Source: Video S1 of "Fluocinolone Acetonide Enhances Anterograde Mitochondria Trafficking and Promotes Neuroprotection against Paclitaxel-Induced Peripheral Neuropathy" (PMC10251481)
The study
The authors culture dorsal root ganglion (DRG) neurons from embryonic day 15 Sprague Dawley rats in two chambers joined by microchannels, one for cell bodies and one for axons. They treat them with PTX (a chemotherapy drug that can damage peripheral nerves), FA (a synthetic steroid) or both, and examine the mitochondria in the axons.

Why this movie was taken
It is the representative time-lapse for the PTX plus FA cotreatment (chosen doses 100 nM PTX, 20 nM FA). Live mitochondrial dyes were used: blue added on the cell-body side, red on the axon side. This file is one panel in a single magenta display colour; which dye it shows is not stated. The direction of the cell bodies is not labelled; in the paper's analysis, anterograde (away from the cell body) is drawn left to right or upper left to lower right. Printed clock 4:17:09 to 4:18:28 PM (79 s, 24 frames, roughly 3.4 s apart if evenly spaced). Scale bar 100 µm.

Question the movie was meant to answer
Do labelled mitochondria in the axon change position under cotreatment, and if so, in which direction and how fast?

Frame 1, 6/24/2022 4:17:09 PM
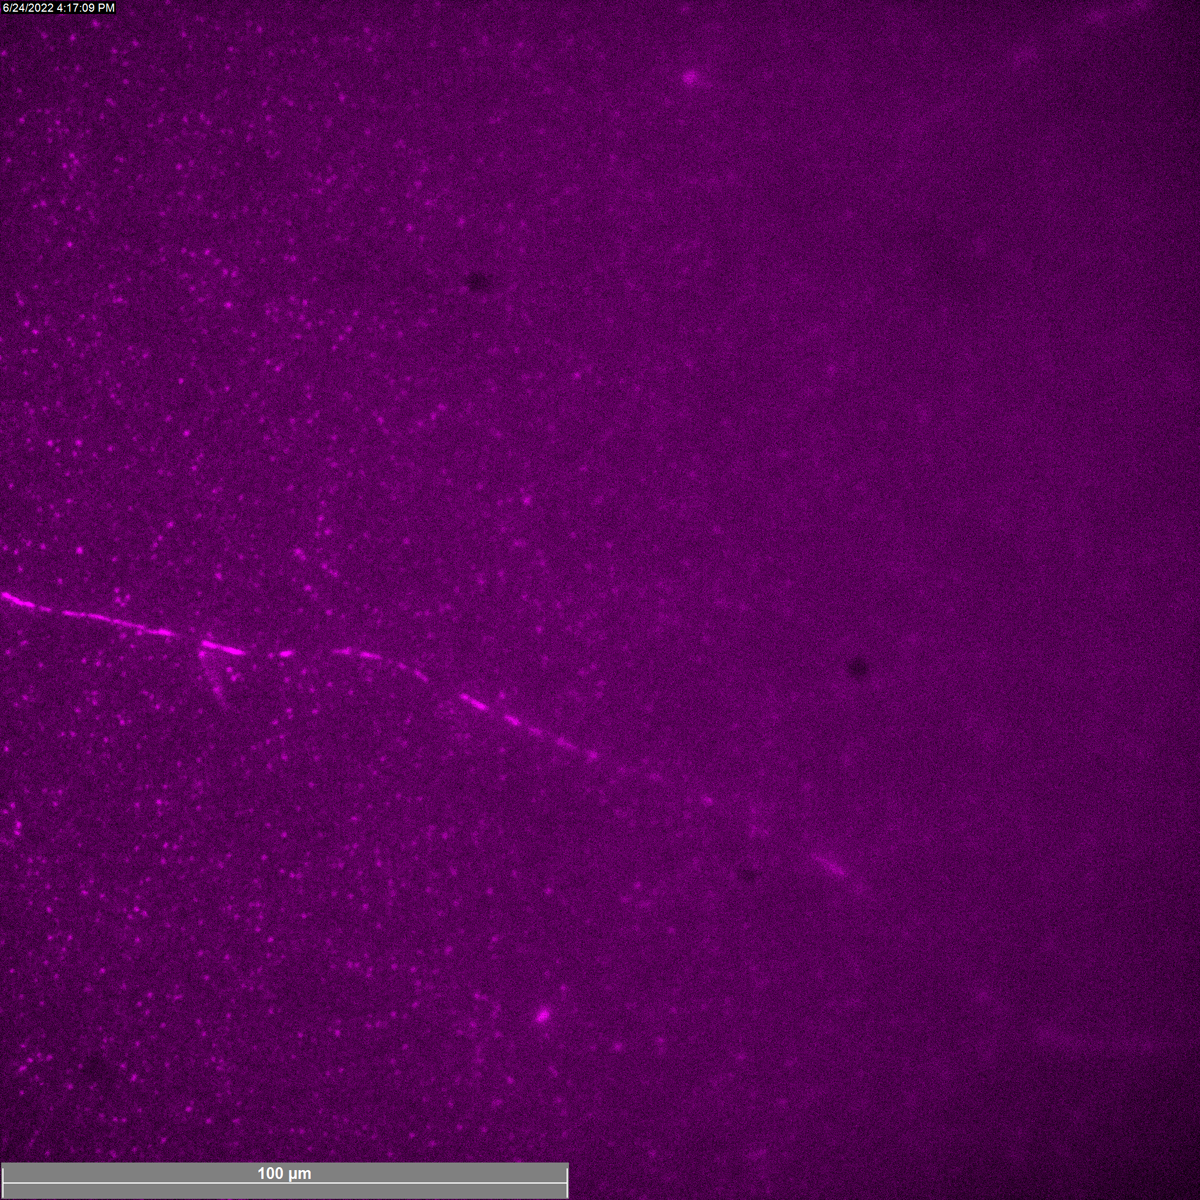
A single sensory axon crosses the field with its mitochondria strung along it in a thin file. Known from other work, these organelles supply ATP and buffer calcium far from the cell body. Kinesin-1 carries them outward along microtubules and dynein carries them back, while anchors such as syntaphilin hold many in place. Paclitaxel binds β-tubulin and over-stabilises microtubules, and it can impair both transport and mitochondrial function. Fluocinolone, a glucocorticoid, is being tested alongside it, and the question is whether mitochondria still travel when both drugs are present.

At the start, the axon holds mitochondria of varied length: rods of roughly 8 µm, or several lying end to end, alternate with pieces of 2–3 µm and unlabelled gaps of several micrometres. They retain dye and have not all collapsed into round fragments, though this does not measure their function. A faint process about 10 µm long meets the axon near one bright rod, probably a branch or a crossing neurite. Farther along, the file dims, at least partly because the axon leaves focus. The scattered dots off the axon are probably dye deposits or debris.

One frame cannot separate moving from anchored mitochondria. A carrier at a typical 0.5–1 µm/s would shift about 2–3 µm per frame, so the gaps should reveal it.

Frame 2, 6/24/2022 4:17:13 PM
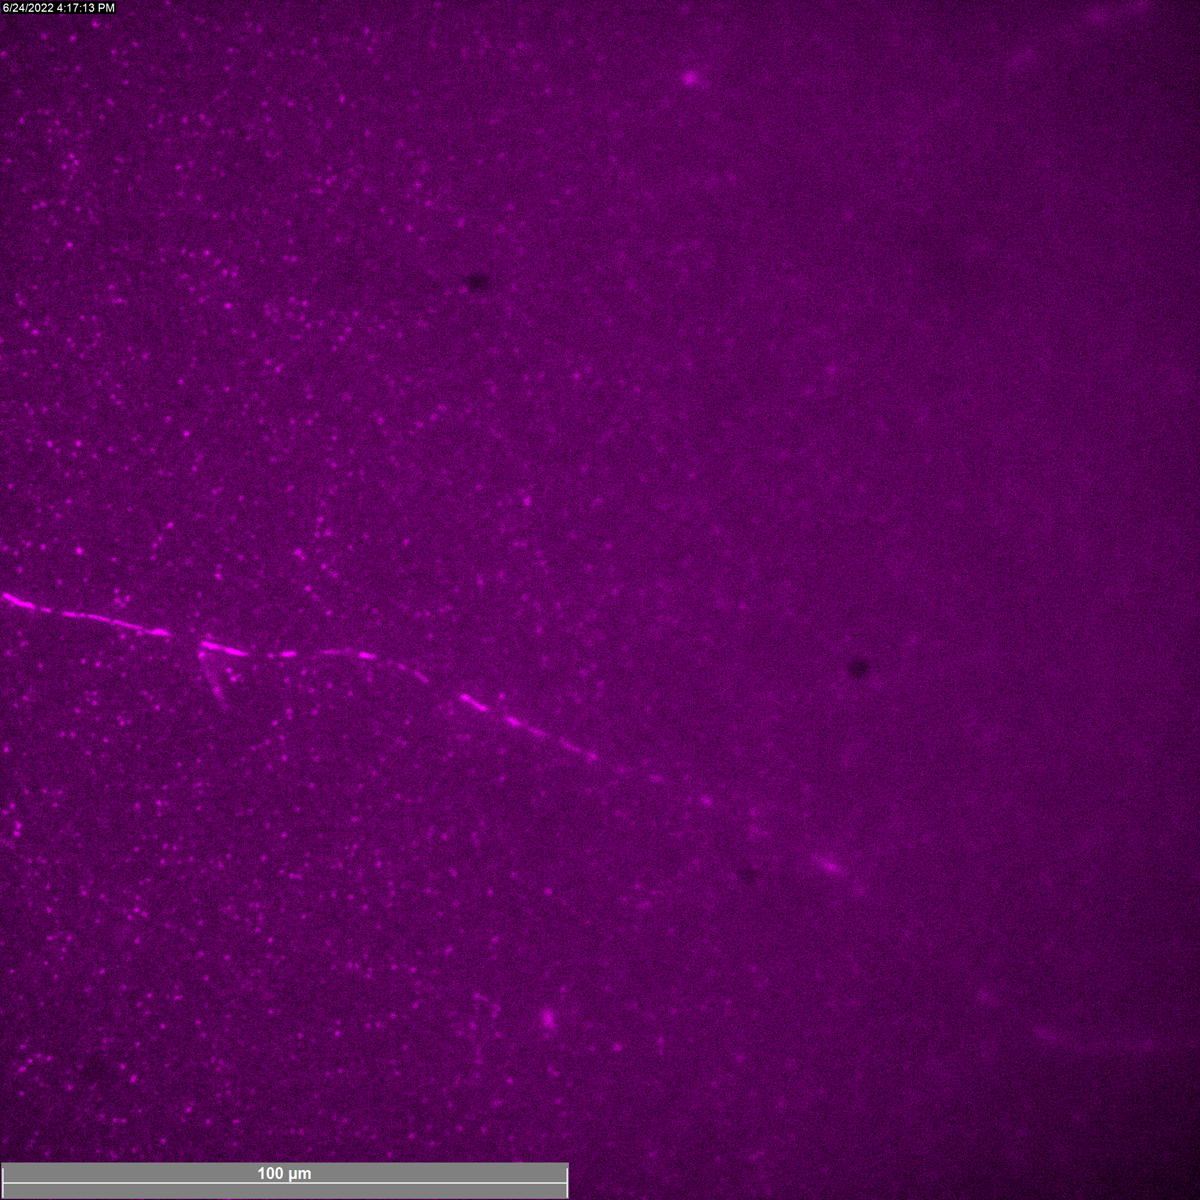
Most mitochondria in this axon hold their places over these 4 s. The bright rod beside the faint side process, the short piece just beyond it and the leading pair past the bend remain where they were, as do the off-axon dots, so the field has not drifted. That fits docking or pausing, but one interval cannot tell these apart or assign a drug effect.

The exceptions lie elsewhere. Between the rod and the bend, thin labelled material now extends about 2 µm into a formerly unlabelled gap, toward the rod, and the brighter piece behind it draws its far end about 1 µm the same way. Mitochondria pulled by a microtubule motor could do this, in the direction that would be retrograde under the paper's convention. Stretching of a tethered organelle, or a small focus change revealing a dim one, could look the same. Farther out, a dim segment shifts just under 1 µm the opposite way, near the limit of what one step can show.

The blurred distal streak brightens without clear displacement, probably a focus change, and cannot count as transport.

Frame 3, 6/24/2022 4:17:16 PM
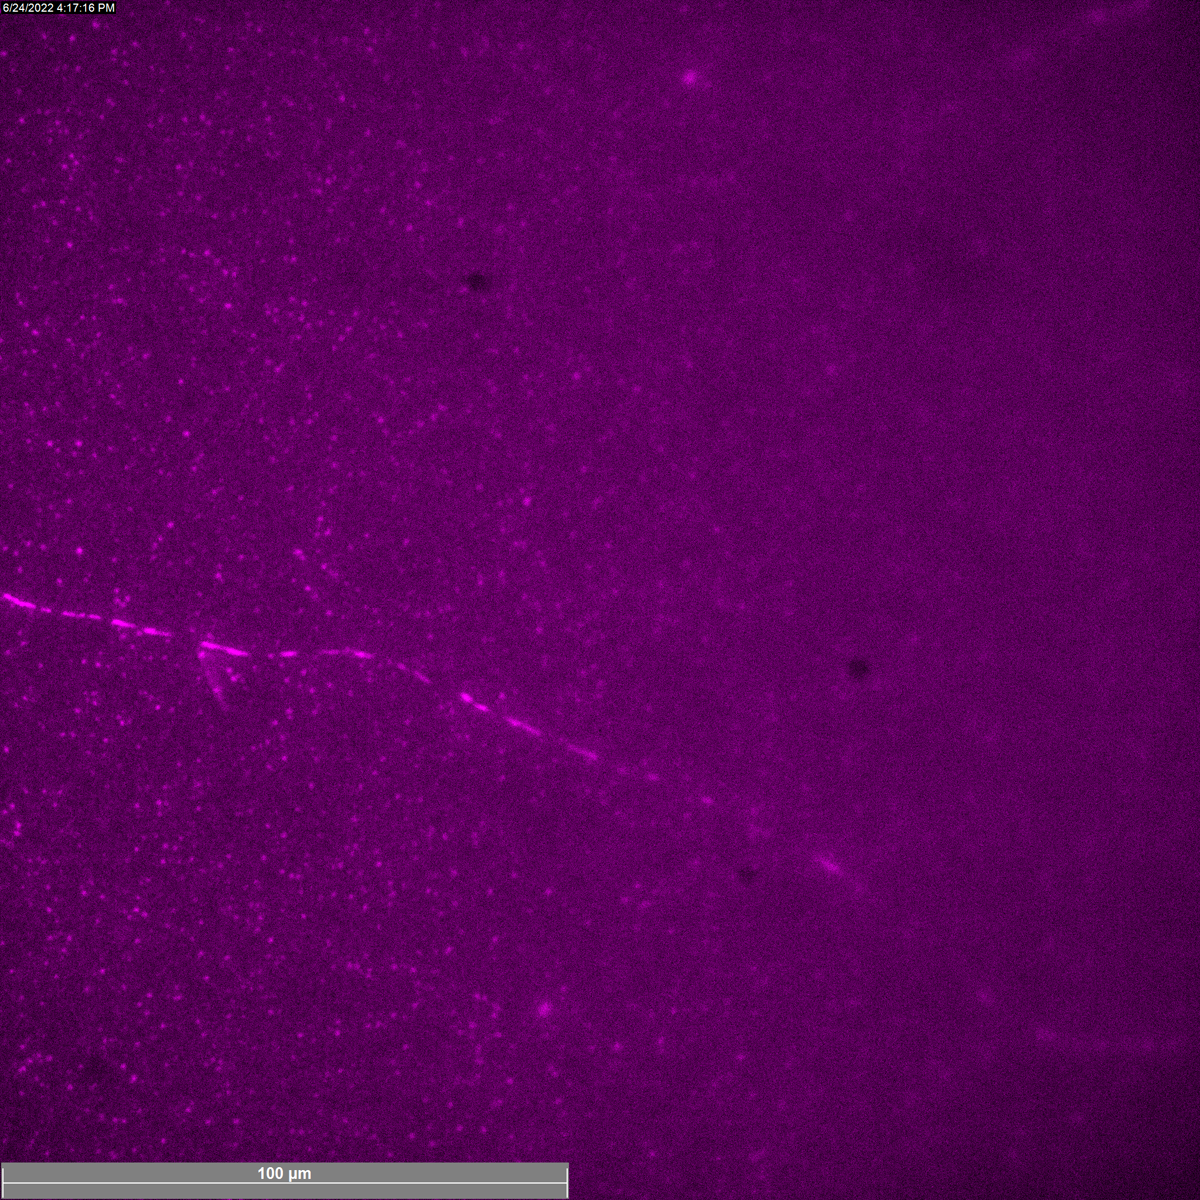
Several mitochondria in this axon now shift by 1–2 µm, in both directions, while others stay docked. Between the rod and the bend, the brightest piece moves another 1 µm or so toward the rod, about 0.3 µm/s. Two steps the same way suggest the start of motor-driven travel, retrograde under the paper's convention. The thin extension ahead of it persists without advancing, so it may be a separate, dimmer organelle that stays put. The rod and the short piece just beyond it hold position.

Upstream of the rod, in the paper's orientation, a nearly continuous stretch resolves into pieces. Its bright end moves nearly 2 µm away from the rod, and another piece brightens about 7 µm closer to the edge of view. One organelle covering 7 µm would need over 2 µm/s, fast for a mitochondrion, so overlapping neighbours sliding and uncovering one another are more likely. Fission is possible but unproven.

Beyond the bend, a gap opens within the leading segment. Farther out, the dim segment that edged outward moves on by nearly 2 µm and meets a parked neighbour, so not all displacement here is retrograde. The distal streak shows no clear displacement.

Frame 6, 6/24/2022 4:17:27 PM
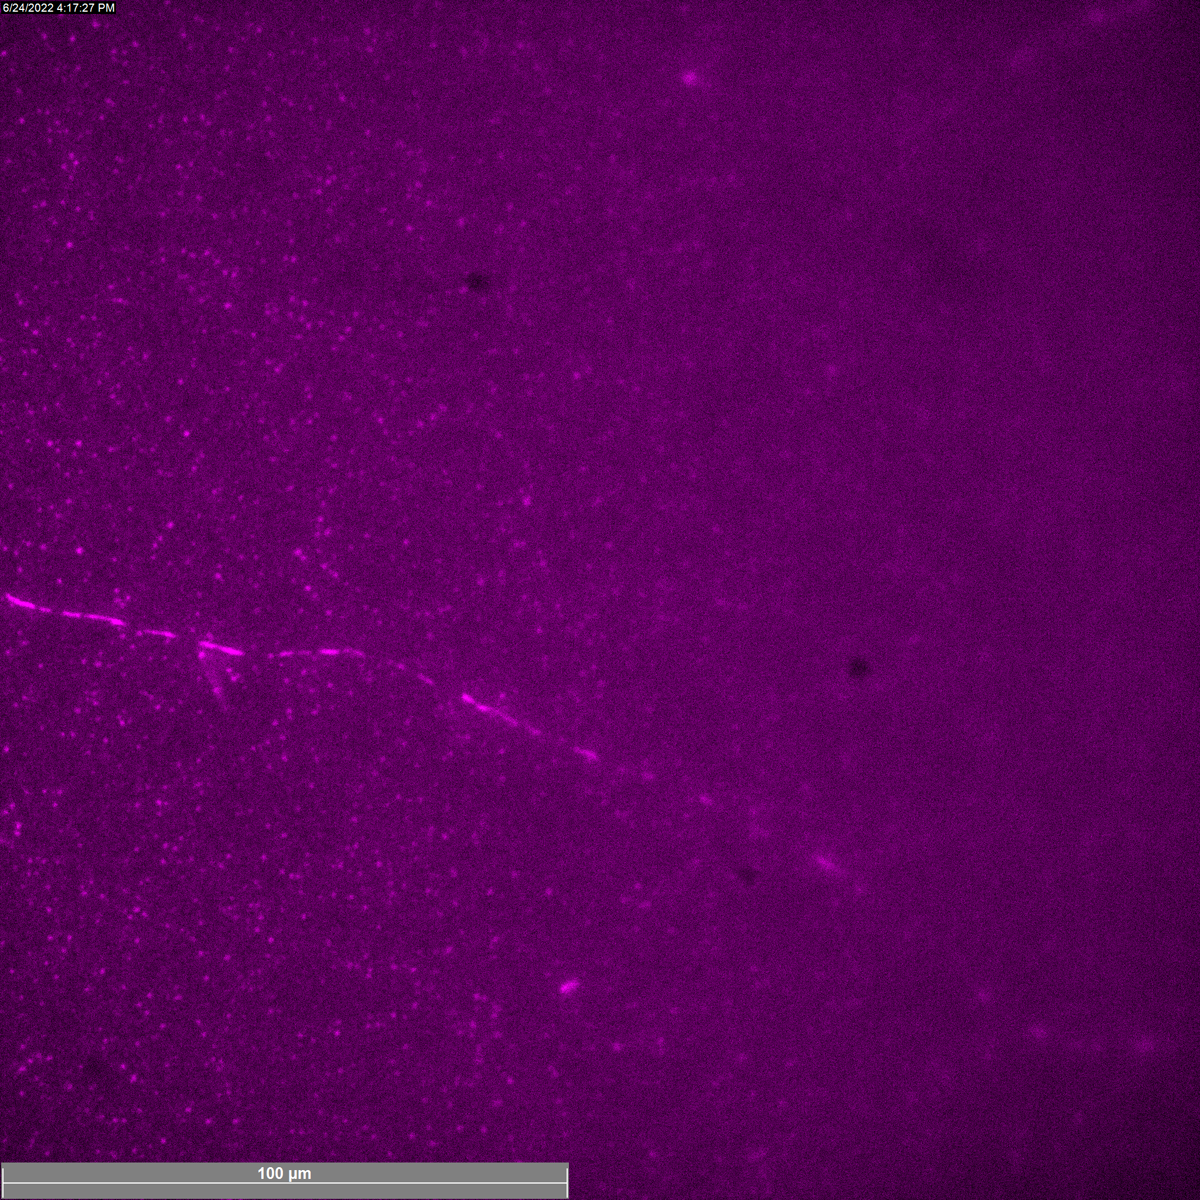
Mitochondria in this axon are travelling, and in both directions. Between the bright rod and the bend, the brightest labelled piece moves stepwise toward the rod by roughly 5–6 µm in 11 s, about 0.5 µm/s. That pace suits microtubule-based transport, probably by dynein, since the direction is retrograde under the paper's convention. Dimmer label remains behind it and was there before it arrived, so it probably slid past a parked neighbour and the overlap added brightness.

Upstream of the rod, one bright label moves about 6 µm away from it, also retrograde. By 4:17:23 a second spot lies on the rod's side, and in the next 4 s it steps about 3 µm toward the rod, near 1 µm/s. A kinesin-driven organelle passing the other way would do this; one step cannot exclude dye shifting within a resident organelle.

Beyond the bend, label in the second segment shifts retrograde by a few micrometres and closes the gap to its neighbour; contact need not mean fusion. The rod and the leading piece past the bend hold position, so the axon is not simply sliding. The bright off-axon body drifts about 6 µm, probably floating debris. Without a control, none of this isolates FA's effect.

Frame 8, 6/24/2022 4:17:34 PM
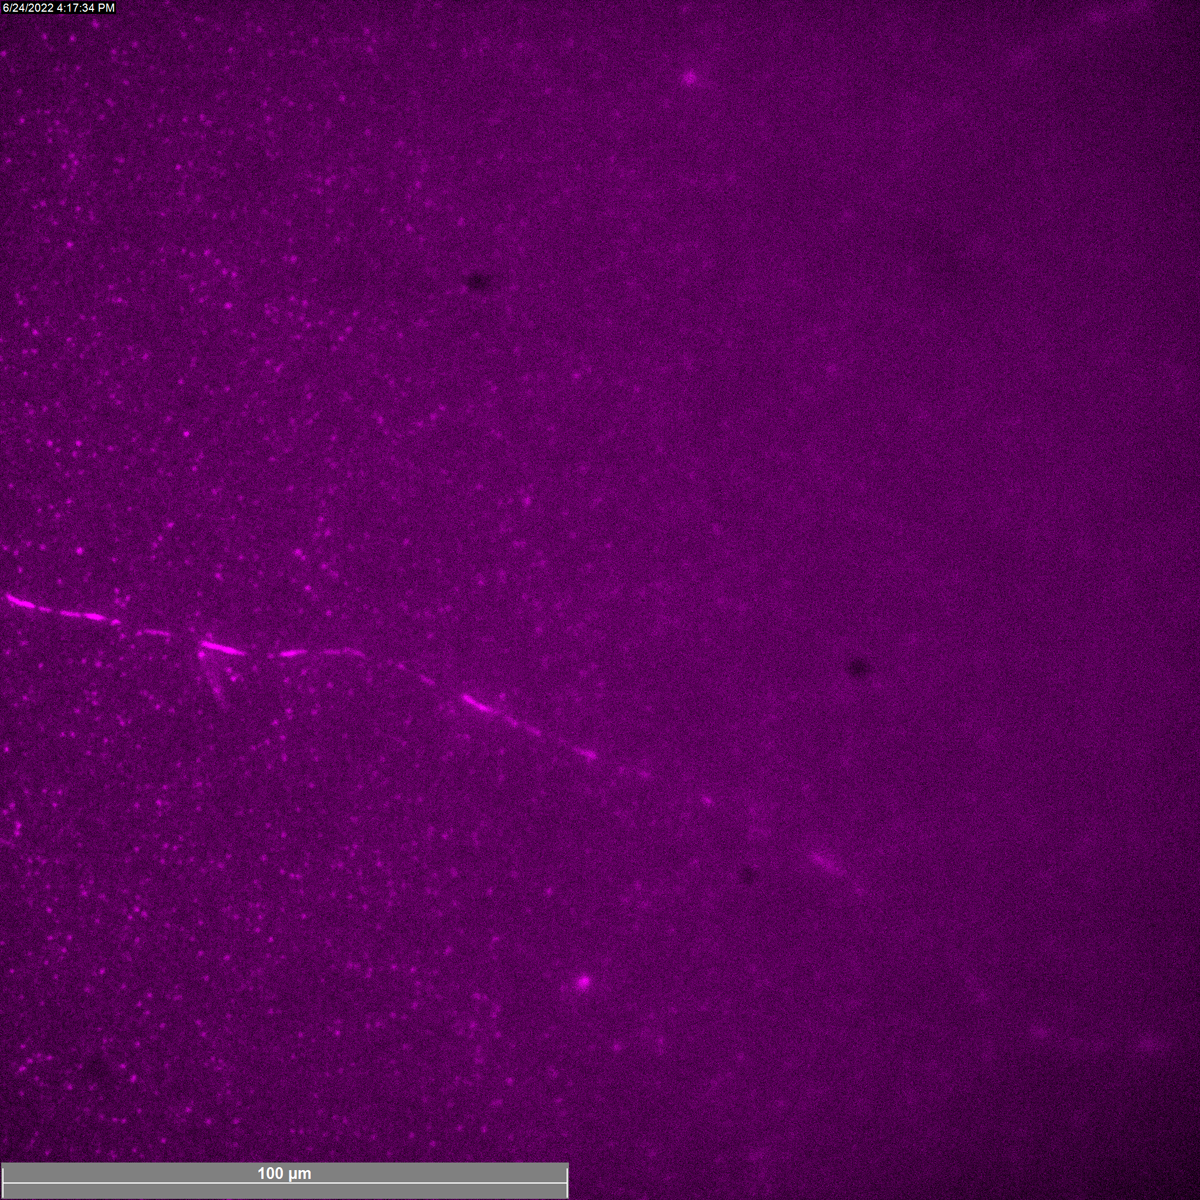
Fast transport now runs both ways along this axon. Between the bend and the parked rod, the bright mitochondrial label advances another 6–7 µm toward the rod in 7 s, close to 1 µm/s, and lands on the short piece parked just beyond the rod, which brightens. Dimmer organelles stay where the label had been, which strengthens the reading that a retrograde (provisional) carrier slid past stationary neighbours, probably pulled by dynein.

Upstream of the rod, the spot that had stepped the other way leaves its neighbours. It appears as a separate streak in a stretch of axon that had been empty, about 4 µm nearer the rod, and by 4:17:34 that stretch is empty again while the dim middle of the rod has filled in. An anterograde organelle, probably on kinesin, moving at about 1 µm/s and now overlapping the rod, fits this best. A dye shift within a resident mitochondrion cannot place label in empty axon.

Another bright piece upstream moves 3–4 µm retrograde, leaving a small fragment. Beyond the bend, label gathers against the parked leading piece. Some microtubule tracks therefore support transport in both directions with both drugs present, but this movie cannot show whether FA preserved it, and which direction is which stays provisional because the soma's side is unlabelled.

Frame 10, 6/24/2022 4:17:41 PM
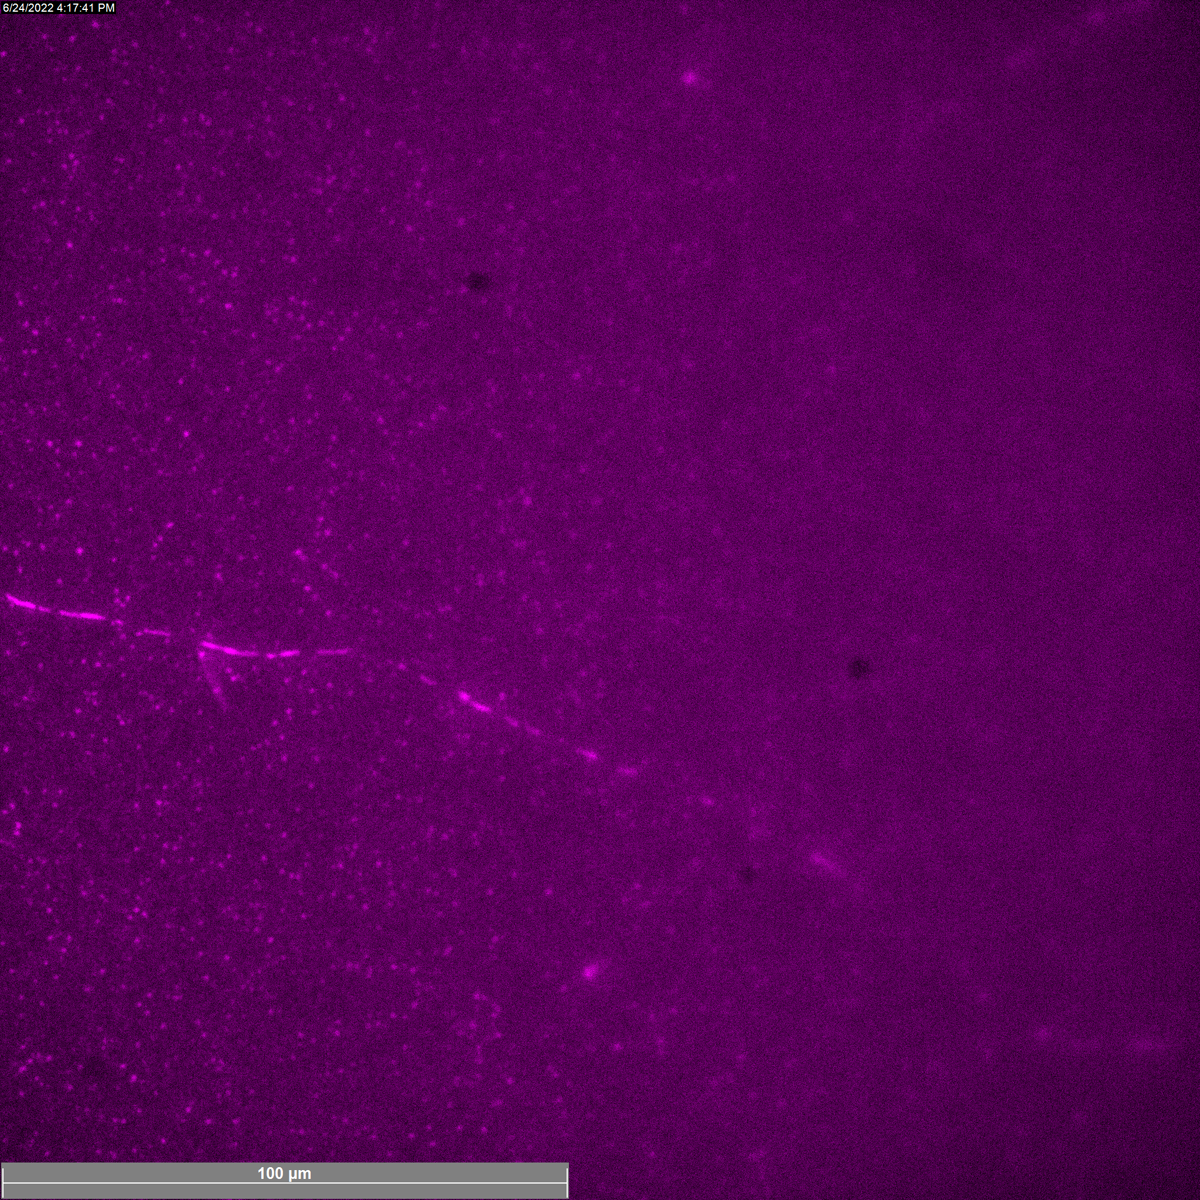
The retrograde (provisional) carrier slows while label emerges from the rod's other end. Between the bend and the parked rod, the carrier's front advances only about 2 µm in 7 s, after nearly 1 µm/s before, and it still overlaps the short piece parked there. Such stop-and-go movement is known from other axons, where motors pause or docked organelles obstruct the path.

The rod stays unchanged until 4:17:38, then faint label extends about 2 µm from its bend-side end while its upstream end holds. This is where the anterograde organelle that ran into the rod would come out if it kept going, so it may be leaving toward the carrier. Stretching of the rod, or label from the carrier's front, remains possible, and the near-contact does not establish fusion. The dimmer organelle behind the carrier loses about 3 µm at its far end, so it was not wholly stationary.

Farther out, a faint piece approaches the segment beyond the bend by nearly 3 µm and brightens, compatible with retrograde transport into better focus. The leading piece past the bend shifts at most 1 µm, and the upstream label begins to spread away from the rod. The distal streak barely changes.

